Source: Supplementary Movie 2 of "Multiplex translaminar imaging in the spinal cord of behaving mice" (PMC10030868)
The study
The authors build a small wearable one-photon fluorescence microscope with custom microlenses, and use it to film calcium activity in genetically defined cell types of the spinal cord in awake, behaving mice.

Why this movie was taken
It tests two-colour recording with a single RGB image sensor. The superficial dorsal horn of the lumbar cord is viewed through a dorsal glass window in a mouse on a spherical treadmill, which receives a noxious tail pinch. Astrocytes express the calcium indicator GCaMP6f (green, brighter when calcium rises). About 2.5 weeks earlier, a virus (AAV9-CaMKII-H2B-GCaMP7f-TagRFP) was injected to put GCaMP7f and the red marker TagRFP in excitatory neuron nuclei. TagRFP marks nuclei and does not report calcium. Top: merge (nuclei red, astrocytes green). Centre: Ch1, TagRFP. Bottom: Ch2, GCaMP, which can carry signal from both indicators. Recorded at 15 frames per second; the clock runs from 00:03:30 to 00:12:40, probably minutes:seconds:hundredths (format not stated). Pinch time is not marked. Scale bar 100 µm.

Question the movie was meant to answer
Can astrocyte and neuronal calcium signals be recorded together in a behaving mouse, and does either change around a tail pinch, when and where?

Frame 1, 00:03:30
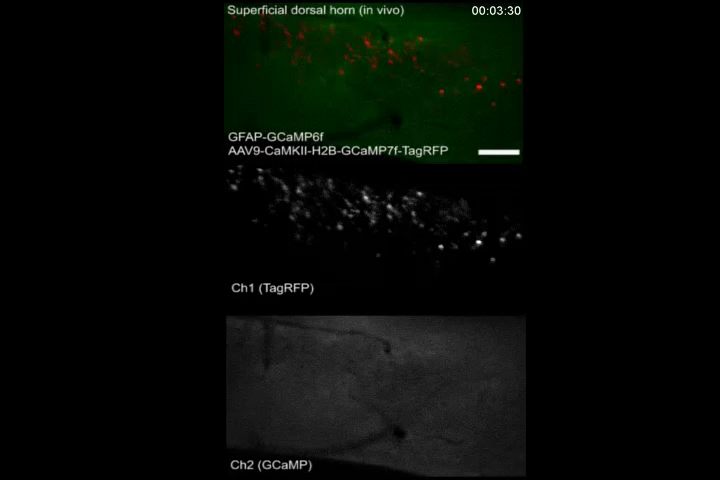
The superficial dorsal horn is the cord's first relay for pain. Nociceptor terminals release glutamate onto its neurons, most of them excitatory, and local circuits pass the signal toward projection neurons and motor reflexes. Astrocytes tile the same tissue, wrapping synapses and vessels. In other work, their calcium rises with intense noxious input or arousal, often through noradrenaline and release from internal stores, and it outlasts neuronal firing. Tail afferents enter mainly caudal to the lumbar segments, so a response here could come through intersegmental or descending pathways as well as direct input. The pinch tests whether astrocytes, neurons or both respond.

For now the astrocyte network looks quiet: GCaMP is dim and nearly even, with no bright cell bodies or spreading wave, as expected if cytosolic calcium is near rest. A single frame cannot establish a baseline, though. TagRFP picks out transduced excitatory neuron nuclei in an oblique band, probably reflecting where the virus spread; its brightness reflects expression and focus, not firing. No matching nuclei stand out in GCaMP, so strong neuronal activity is not evident, although weak nuclear signals could hide in astrocyte fluorescence. Blood vessels appear as dark branches because haemoglobin absorbs light, and they provide fixed landmarks for judging tissue movement.

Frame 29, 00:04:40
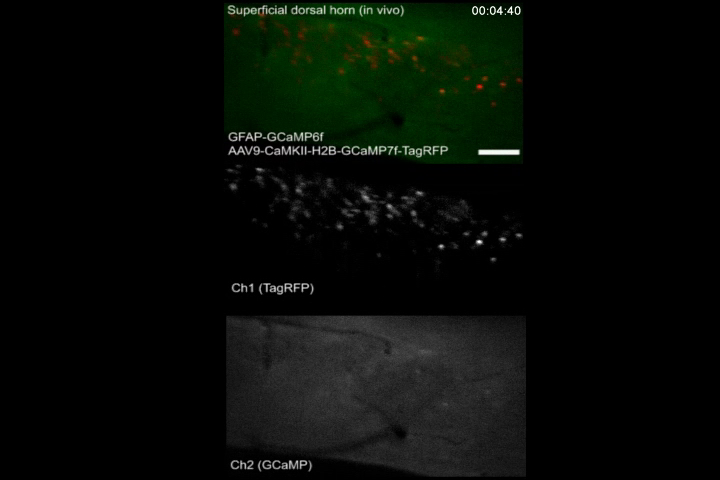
Some transduced excitatory neurons are now probably becoming active. From about 00:04:20, GCaMP spots appear at several TagRFP-marked nuclei: beside the bent vessel, in the sparser end of the labelled band, and near the short vessel at its far end. TagRFP does not rise there, so refocusing alone is an unlikely cause. Nor does red bleed-through explain it well, because the brightest TagRFP nucleus shows no comparable GCaMP spot. Firing opens voltage-gated and synaptic calcium channels, and calcium reaches H2B-GCaMP7f through the nuclear pores, so the nuclear signal reports recent spiking with some delay.

Only a subset responds, as expected if neurons differ in their inputs and thresholds. Diffuse GCaMP also starts to creep up from about 00:04:15, by roughly a sixth at the end, even in tissue without labelled nuclei. That could be the first astrocyte rise or scattered neuronal light, so neurons stand out first but do not clearly start first. This could be the first volley from the pinch, or activity linked to movement. The clock's last field rolls over at 60, so it most likely counts sixtieths of a second, which makes this interval about 1.2 s long.

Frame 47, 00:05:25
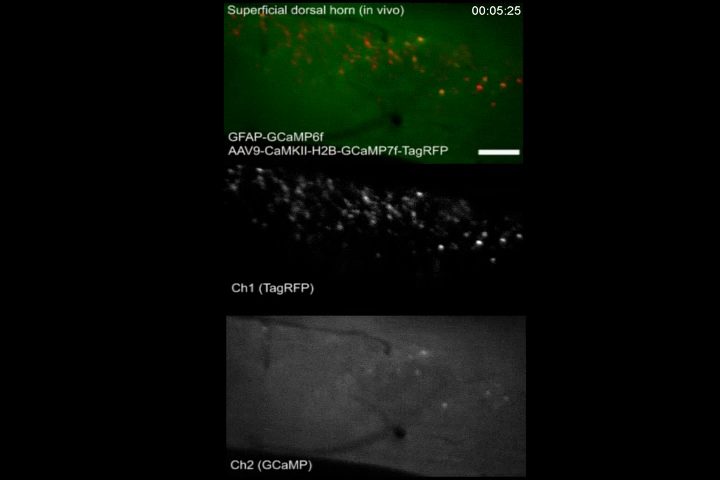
Excitatory-neuron activity is strengthening. The nuclei that first lit up, beside the bent vessel and in the sparser end of the band, about double their GCaMP contrast. A few dimmer ones in the denser band and others farther along the sparser end catch up, while the nucleus near the short vessel is already close to its plateau. The rise is gradual and sustained, as expected if repeated spiking keeps calcium high in the nucleus, where entry and clearance are slow. The brightest TagRFP nucleus still gains no GCaMP, which supports selective recruitment.

The cord also moves: TagRFP dims briefly midway and then recovers. TagRFP rises by about a third at the responding nuclei but by only about a tenth or less at most others. A shared refocus should brighten neighbours alike, so some GCaMP light may be leaking into the TagRFP channel, although focus could differ between cells.

Diffuse GCaMP climbs by about a third across the field, including tissue without labelled nuclei, without distinct astrocyte bodies or a wave. Scattered neuronal light would fade away from the active nuclei, so astrocytes are probably responding too. Both cell types are now rising, but the neurons are much nearer their plateau.

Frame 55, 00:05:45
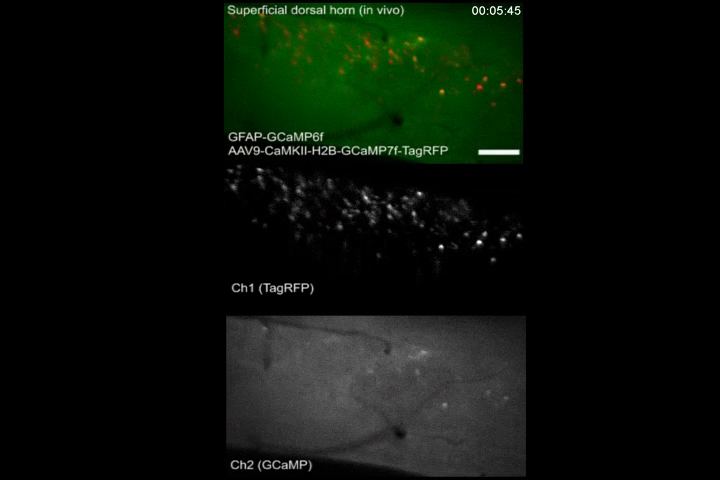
Astrocytes are now clearly part of the response. Diffuse GCaMP climbs by about a quarter across the dorsal horn, while TagRFP rises far less, so brighter illumination or a simple refocus of the labelled nuclei is an unlikely cause. The territory between the vessels looks darker, but it started darker and gains in proportion with the tissue around it, so this is not evidence that its astrocytes respond later.

Beside the bent vessel, the compact nuclear spot becomes an irregular, extended patch. A second, dimmer TagRFP nucleus that is also active lies under the extension, so two neighbouring neurons account for part of its shape. A nucleus-confined sensor should not fill the space between them, so astrocyte processes or blur are probably contributing. The other active nuclei persist without clear further gain, so neuronal recruitment has probably levelled off.

A plausible driver is neuronal glutamate or descending noradrenaline releasing calcium from astrocyte stores, either of which would explain why the astrocyte rise is slower than the neuronal one.

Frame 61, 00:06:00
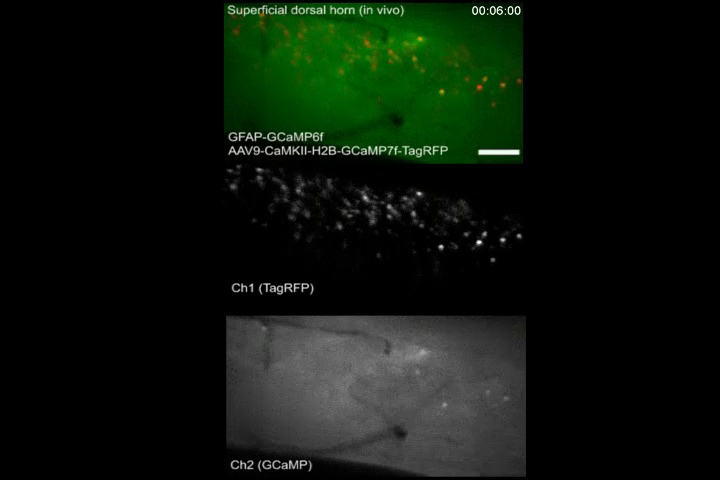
Astrocyte calcium is still climbing, and it does so across the whole field. Diffuse GCaMP rises by about a fifth on the densely labelled side of the vessel loop, in the sparser end and inside the loop alike. The enclosed territory remains darker, as it was at rest, but its relative gain is at least as large as that outside, so its astrocytes are not lagging. Its border stands out more because the same proportional rise widens a difference that was already there. TagRFP stays nearly level, so brighter illumination does not explain the gain. Beside the bent vessel, the irregular patch widens into a soft halo around its original core and gains more than most tissue, which fits astrocyte processes joining active nuclei, although blur could add to it.

Excitatory neurons show no further recruitment. Their GCaMP contrast above the surrounding tissue holds steady; those near the enclosed territory look less prominent because the astrocyte signal around them rises, not because they fall silent.

This broad, gradual increase suits a shared drive such as noradrenaline, perhaps with local glutamate, better than a wave passing from cell to cell: no travelling front is visible.

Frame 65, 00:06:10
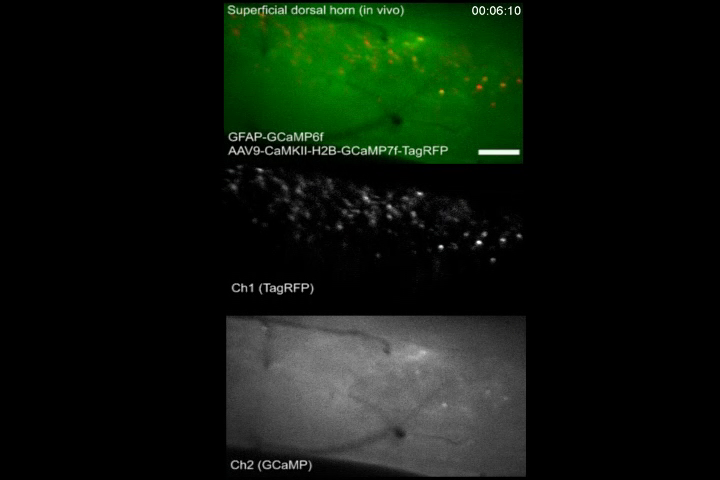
Astrocytes are still raising calcium across the dorsal horn. Diffuse GCaMP climbs even as TagRFP nuclei smear and dim midway, then sharpen again. That smear marks a brief shift of the cord, so movement does not readily account for the lasting rise. Beside the bent vessel, the halo becomes a brighter streak and shows the largest gain in brightness anywhere. This strengthens the case for astrocyte processes around the active nuclei, although the cells cannot be resolved.

The enclosed territory brightens as fast as the tissue on the densely labelled side, and relative to its dim start it is now ahead. Its astrocytes therefore share the general response rather than joining late. Its curved border softens, although thin vessels nearby also change in sharpness, so focus probably contributes to that pattern.

Excitatory neurons show no new recruitment. The isolated nucleus persists after dipping during the smear, while those further into the sparser end lose a little contrast, through rising astrocyte background or waning activity. The widespread gain without a travelling front still fits a shared drive such as noradrenaline.

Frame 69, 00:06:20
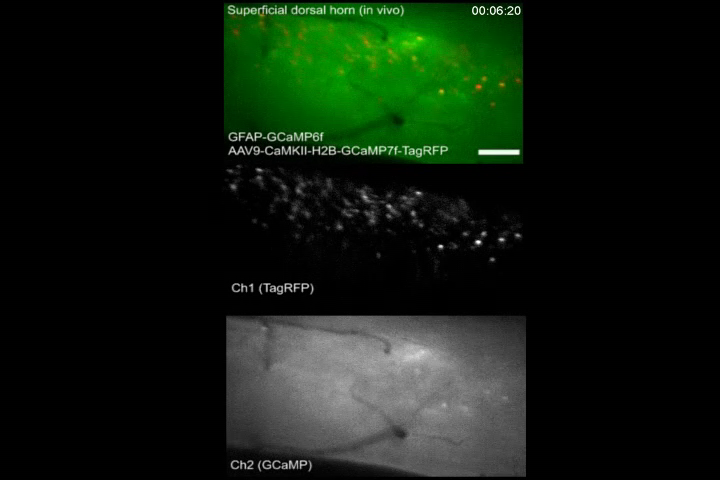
Astrocyte calcium is still rising, and the signal near the active neurons is becoming broader than their nuclei. Diffuse GCaMP climbs on both sides of the vessel loop and within it, most strongly at the end of the interval, while TagRFP stays level or dims. Beside the bent vessel, the streak fills out into a wide patch as its sharp core loses contrast. This is what branching astrocyte processes would produce as calcium spreads through more of their volume, or as neighbouring astrocytes join.

Soft, irregular patches also strengthen around the isolated nucleus in the sparser end. They lack clear, compact TagRFP partners, so they are probably local astrocyte domains, although a dim, defocused nucleus could contribute. That nucleus stands out less now, through rising background, slight defocus or early decline in firing.

Vessels sharpen as many labelled nuclei soften, so the focal plane has probably shifted and may exaggerate the broadening. Local patches on top of a widespread rise suggest shared drive plus local synaptic input.

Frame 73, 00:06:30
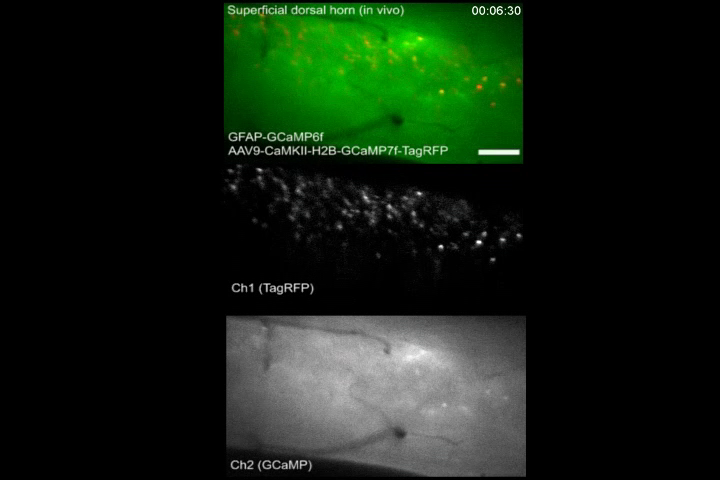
Astrocyte calcium keeps climbing across the dorsal horn, and the patch beside the bent vessel is still gaining on its surroundings. GCaMP there brightens into a denser, irregular area with short streaks. Many TagRFP nuclei stay level or sharpen slightly, so the earlier explanation that defocus was broadening the patch fits this interval less well. Branching processes of one or several astrocytes, probably driven by local synaptic input on top of the shared drive, would give this shape, although active nuclei may lie within it.

Near the sparser end, the isolated excitatory nucleus remains a compact GCaMP spot at its TagRFP partner, while the soft patch next to it persists without one. This supports two sources side by side: a neuron whose nuclear calcium is still raised, and probably an astrocyte domain. My suggestion that the neuron's firing was declining now looks weaker.

The thin vessels of the loop fade as tissue brightens around them, through out-of-focus astrocyte light or a small focal shift. No travelling front or new neuronal recruitment is evident.

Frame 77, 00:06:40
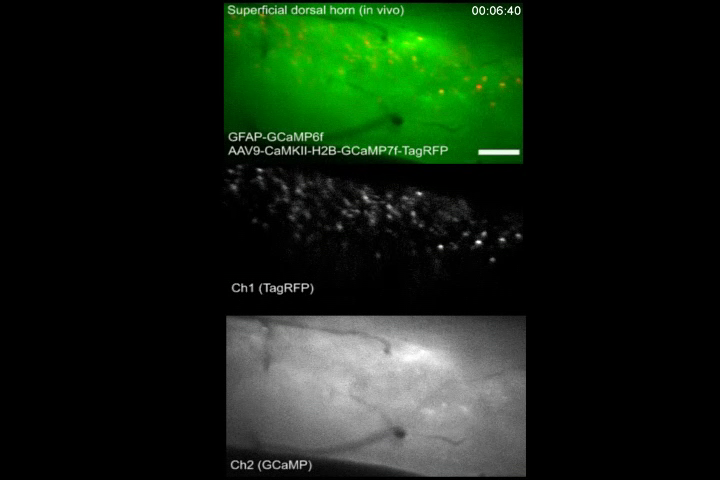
Excitatory neurons and astrocytes now appear to diverge: nuclear calcium signals weaken while astrocyte calcium keeps rising. The isolated nucleus in the sparser end is still a clear GCaMP spot midway, then loses about a third of its contrast while its TagRFP partner stays bright. It remains visible, and the other active nuclei lose contrast in the same step. Waning spiking, with calcium being cleared from the nucleus, would explain this, so the possible firing decline I played down last time regains support. Rising astrocyte background and slight motion could exaggerate so sudden a change.

The soft patches flanking that nucleus strengthen as it weakens, which favours a separate, probably astrocytic source. Beside the bent vessel, the streaks merge into a brighter, smoother patch extending away from the vessel, probably as calcium fills more astrocyte processes. Its brightest part has reached the display ceiling, so the smoothness is partly clipping. The enclosed territory gains as much as the tissue bordering it, so the rise is general rather than confined to one side. Astrocyte calcium outlasting neuronal firing would fit slower release from internal stores.

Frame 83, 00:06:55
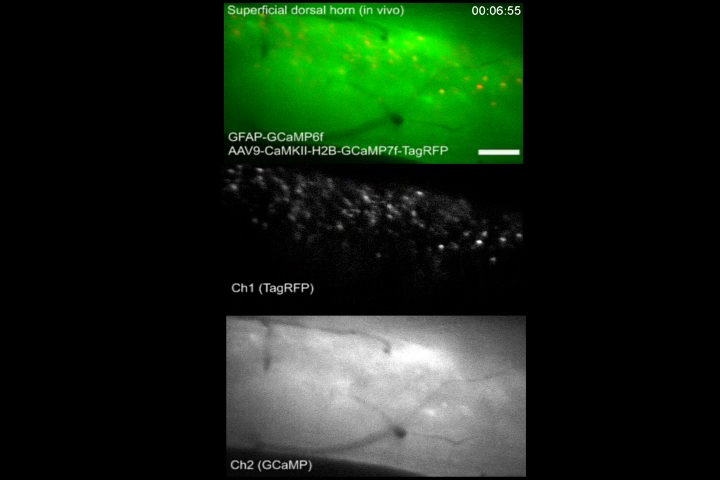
Astrocytes dominate the response now, with calcium still rising while excitatory neurons show no renewed activity. The rise is slowing: diffuse GCaMP gains about a tenth over the interval, in ever smaller steps. Beside the bent vessel, the GCaMP patch grows into a broad, nearly uniform area stretching away from the vessel. TagRFP there does not rise to match, so brighter illumination or refocusing the nuclei explains this poorly. The patch spans many nuclear widths and probably combines several neighbouring astrocytes, with scattered light softening its edges. Its centre is at the display ceiling, which flattens its texture, hides any further rise and makes the active nuclei beneath it unreadable.

The isolated nucleus remains a distinct but weaker GCaMP spot, at a little over half of its best contrast, although its TagRFP partner persists, so its decline was not just a passing flicker. The two soft patches flanking it now diverge: the one nearer the vessel loop brightens while the other loses contrast. Separate astrocyte domains with different local inputs or calcium-release timing could produce this. The diagonal vessel stands out more sharply, either because brighter tissue lies behind it or because focus shifted slightly.

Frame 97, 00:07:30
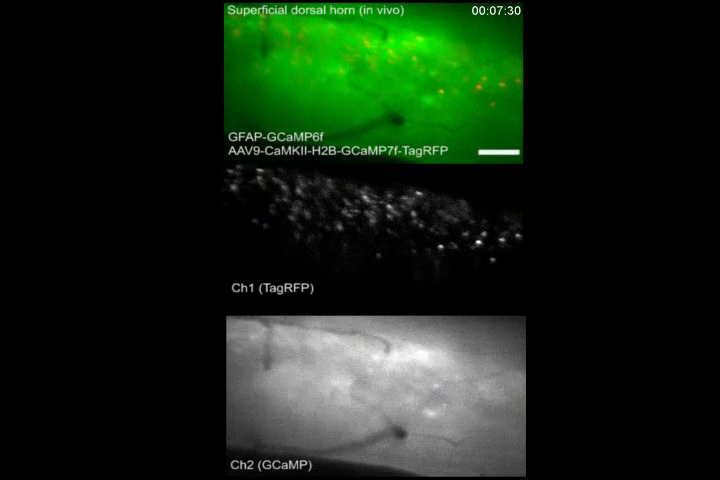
The astrocyte response has crested and is starting to subside. Diffuse GCaMP levels off at 00:07:00 to 00:07:10, at nearly five times its starting level, then slips by almost a tenth. The patch beside the bent vessel stays clipped at the display ceiling for the first half, then contracts and breaks into smaller bright areas. TagRFP changes much less, so lower illumination is an unlikely cause, though vessel contrast shifts and some blur may contribute. As release from internal stores wanes, pumps probably return calcium to the endoplasmic reticulum and out of the cell.

Recovery is uneven, as expected if astrocyte domains differ in local input or clearance. The soft patch flanking the isolated neuron stays bright. A small spot near the diagonal vessel emerges around the crest and becomes distinct. It sits on a dim TagRFP nucleus, so it may be a weakly labelled excitatory neuron that responds late, although an astrocyte lying over it is possible. The isolated neuron's GCaMP spot weakens further while its TagRFP persists, giving no sign of renewed firing. Astrocyte calcium has thus outlasted that neuron's peak.

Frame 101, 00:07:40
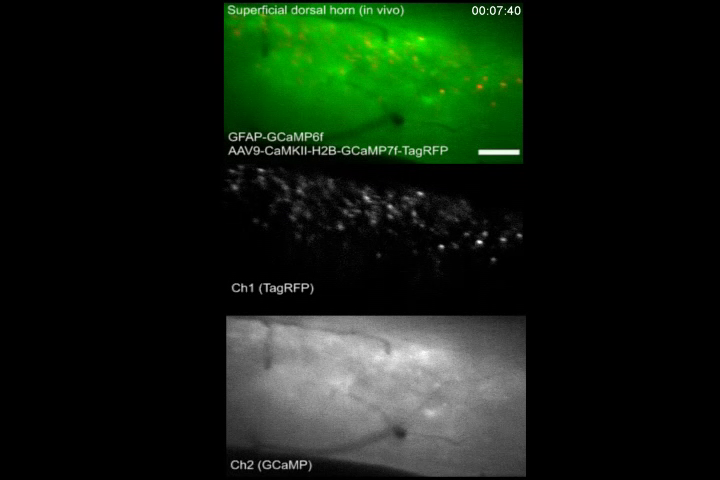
Astrocyte calcium is still falling, and the decline is now clearer than any motion effect. Diffuse GCaMP dims gradually across the dorsal horn, including the bright tissue bordering the enclosed territory, while TagRFP nuclei hold nearly steady. Net calcium removal, by pumping back into the endoplasmic reticulum and out of the cell, probably now exceeds release from stores.

Beside the bent vessel, the astrocyte patch retracts to a few small bright areas. The brightest lies close to a TagRFP nucleus, so the excitatory neuron that lit up early may still hold raised nuclear calcium as the surrounding astrocyte haze clears. An astrocyte soma or process overlying it could look the same.

The small spot by the diagonal vessel fades and the soft patch flanking the isolated neuron contracts, though its core stays bright. That core is probably an astrocyte domain recovering late. The isolated neuron shows no renewed GCaMP rise. The vessels shift only slightly, so small local contrast changes remain uncertain.

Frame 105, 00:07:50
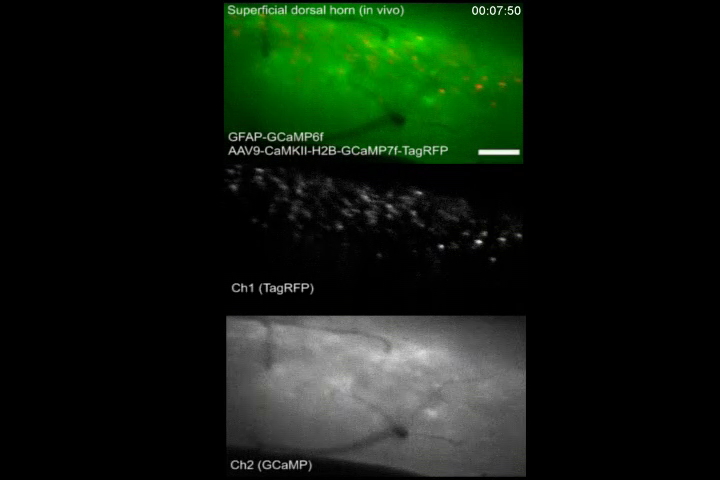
Astrocyte calcium keeps falling, most visibly in the shared, diffuse component, while local domains recover more slowly. GCaMP haze dims by about an eighth across the dorsal horn, including inside the vessel loop, and the loop's thin vessels stand out again. TagRFP nuclei smear and dim, and are still soft at the end, so the cord has probably shifted. That movement may change how the vessels look, but it does not readily explain a widespread decline continuing from the last interval.

Three areas remain raised: tissue beside the bent vessel, a patch bordering the loop on its densely labelled side, and the compact core flanking the isolated neuron. The first two soften slightly, whereas the core holds its contrast despite the blur. If a shared drive such as noradrenaline is fading, domains with lingering synaptic input or slower calcium clearance would emerge in this way.

The isolated excitatory nucleus loses GCaMP contrast as its TagRFP softens too, so this dip is probably focus rather than a sudden end of activity; nothing suggests a second volley. Nuclear calcium beside the bent vessel cannot be cleanly separated from astrocyte signal.

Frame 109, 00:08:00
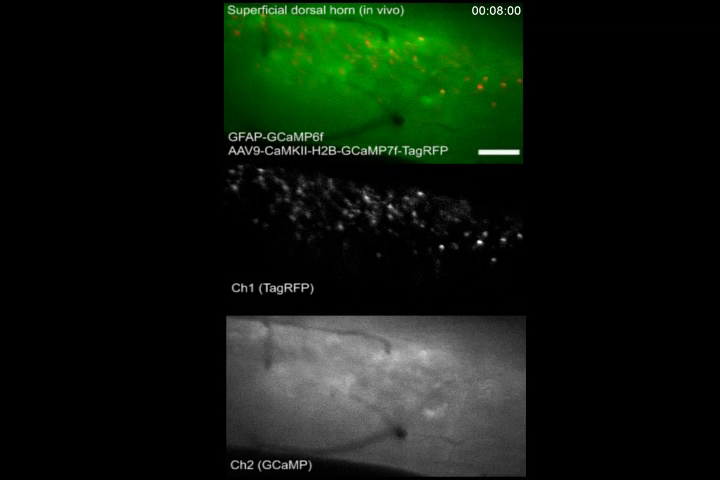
Astrocyte calcium continues to subside across the dorsal horn, and the last of the local domains are now falling too. Diffuse GCaMP drops by about an eighth while TagRFP nuclei sharpen and brighten, so neither blur nor weaker illumination readily explains the loss. Pumping into the endoplasmic reticulum and out of the cell probably still outpaces calcium release.

Beside the bent vessel, the patch dims and separates into smaller spots. The most compact lies at a bright TagRFP nucleus, so lingering nuclear calcium in that excitatory neuron remains plausible as astrocyte haze clears; sharper focus also helps reveal it.

The core flanking the isolated neuron dims. A short arc links it to a compact GCaMP spot that sits on the isolated neuron's own TagRFP nucleus. The spot is probably that nucleus, still holding part of its raised calcium, and the fainter arc may be an astrocyte process. The spot becomes clearer as TagRFP sharpens, so refocusing explains its return better than new firing or spreading calcium.

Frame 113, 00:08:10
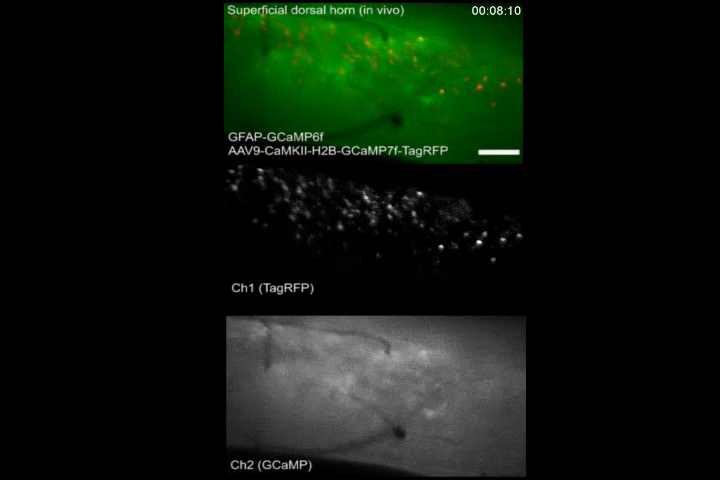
Astrocyte calcium is still draining away, and the remaining local domains are falling with it while some nuclear spots persist. Diffuse GCaMP dims in two similar steps on both sides of the vessel loop, while most TagRFP nuclei hold their brightness, so removal of calcium by pumps probably continues to outpace its release from stores.

The patch beside the bent vessel fades further, but its most compact spot persists at its TagRFP partner. That persistence modestly supports slowly clearing nuclear calcium in this early-responding excitatory neuron, though an overlying astrocyte could look the same. The area bordering the loop also stays above its surroundings, as expected of astrocytes with slower clearance or lingering synaptic input.

The core flanking the isolated neuron dims, and the faint arc beside it neither lengthens nor moves. The compact spot at the arc's end stays on the isolated neuron's TagRFP nucleus, with roughly 40% of its earlier peak contrast. Nuclear calcium there has probably not fully cleared, although astrocyte light could add to the spot. It does not climb, so renewed firing is not evident.

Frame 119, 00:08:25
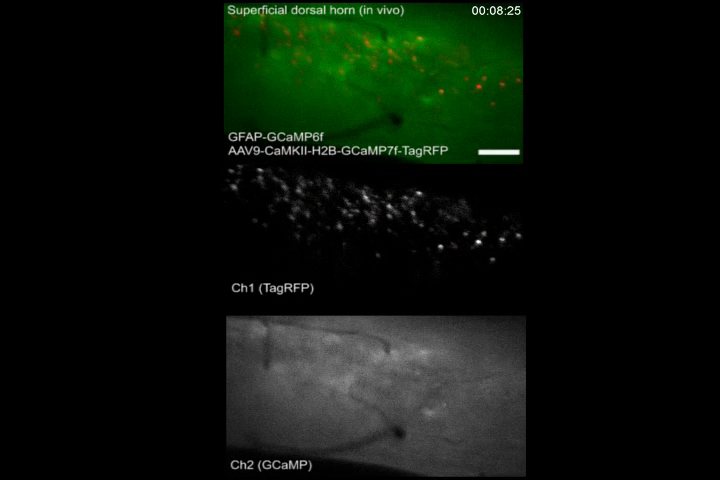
Calcium is still returning toward rest in the astrocytes, while some excitatory nuclei hold a weak residual signal. Diffuse GCaMP falls in stages on both sides of the vessel loop, while TagRFP holds nearly level, so pumps in the astrocytes probably continue to outpace store release.

Beside the bent vessel, the compact GCaMP spot keeps its contrast at its TagRFP partner as the softer surroundings dim. Slow clearance of nuclear calcium, or continued low-rate firing, would explain this, but so would an overlying astrocyte.

The core flanking the isolated neuron keeps its contrast relative to the dimming tissue. The arc leading from it becomes hard to follow, and TagRFP nuclei soften slightly at the end, so a small shift of the cord may hide it. The isolated nucleus still shows a small GCaMP spot, neither rising nor clearly falling, so a second neuronal response is not evident there. Nuclear sensors in several other nuclei of the sparser end have faded much further, as expected if neurons differ in how long they fire or how fast they clear calcium.

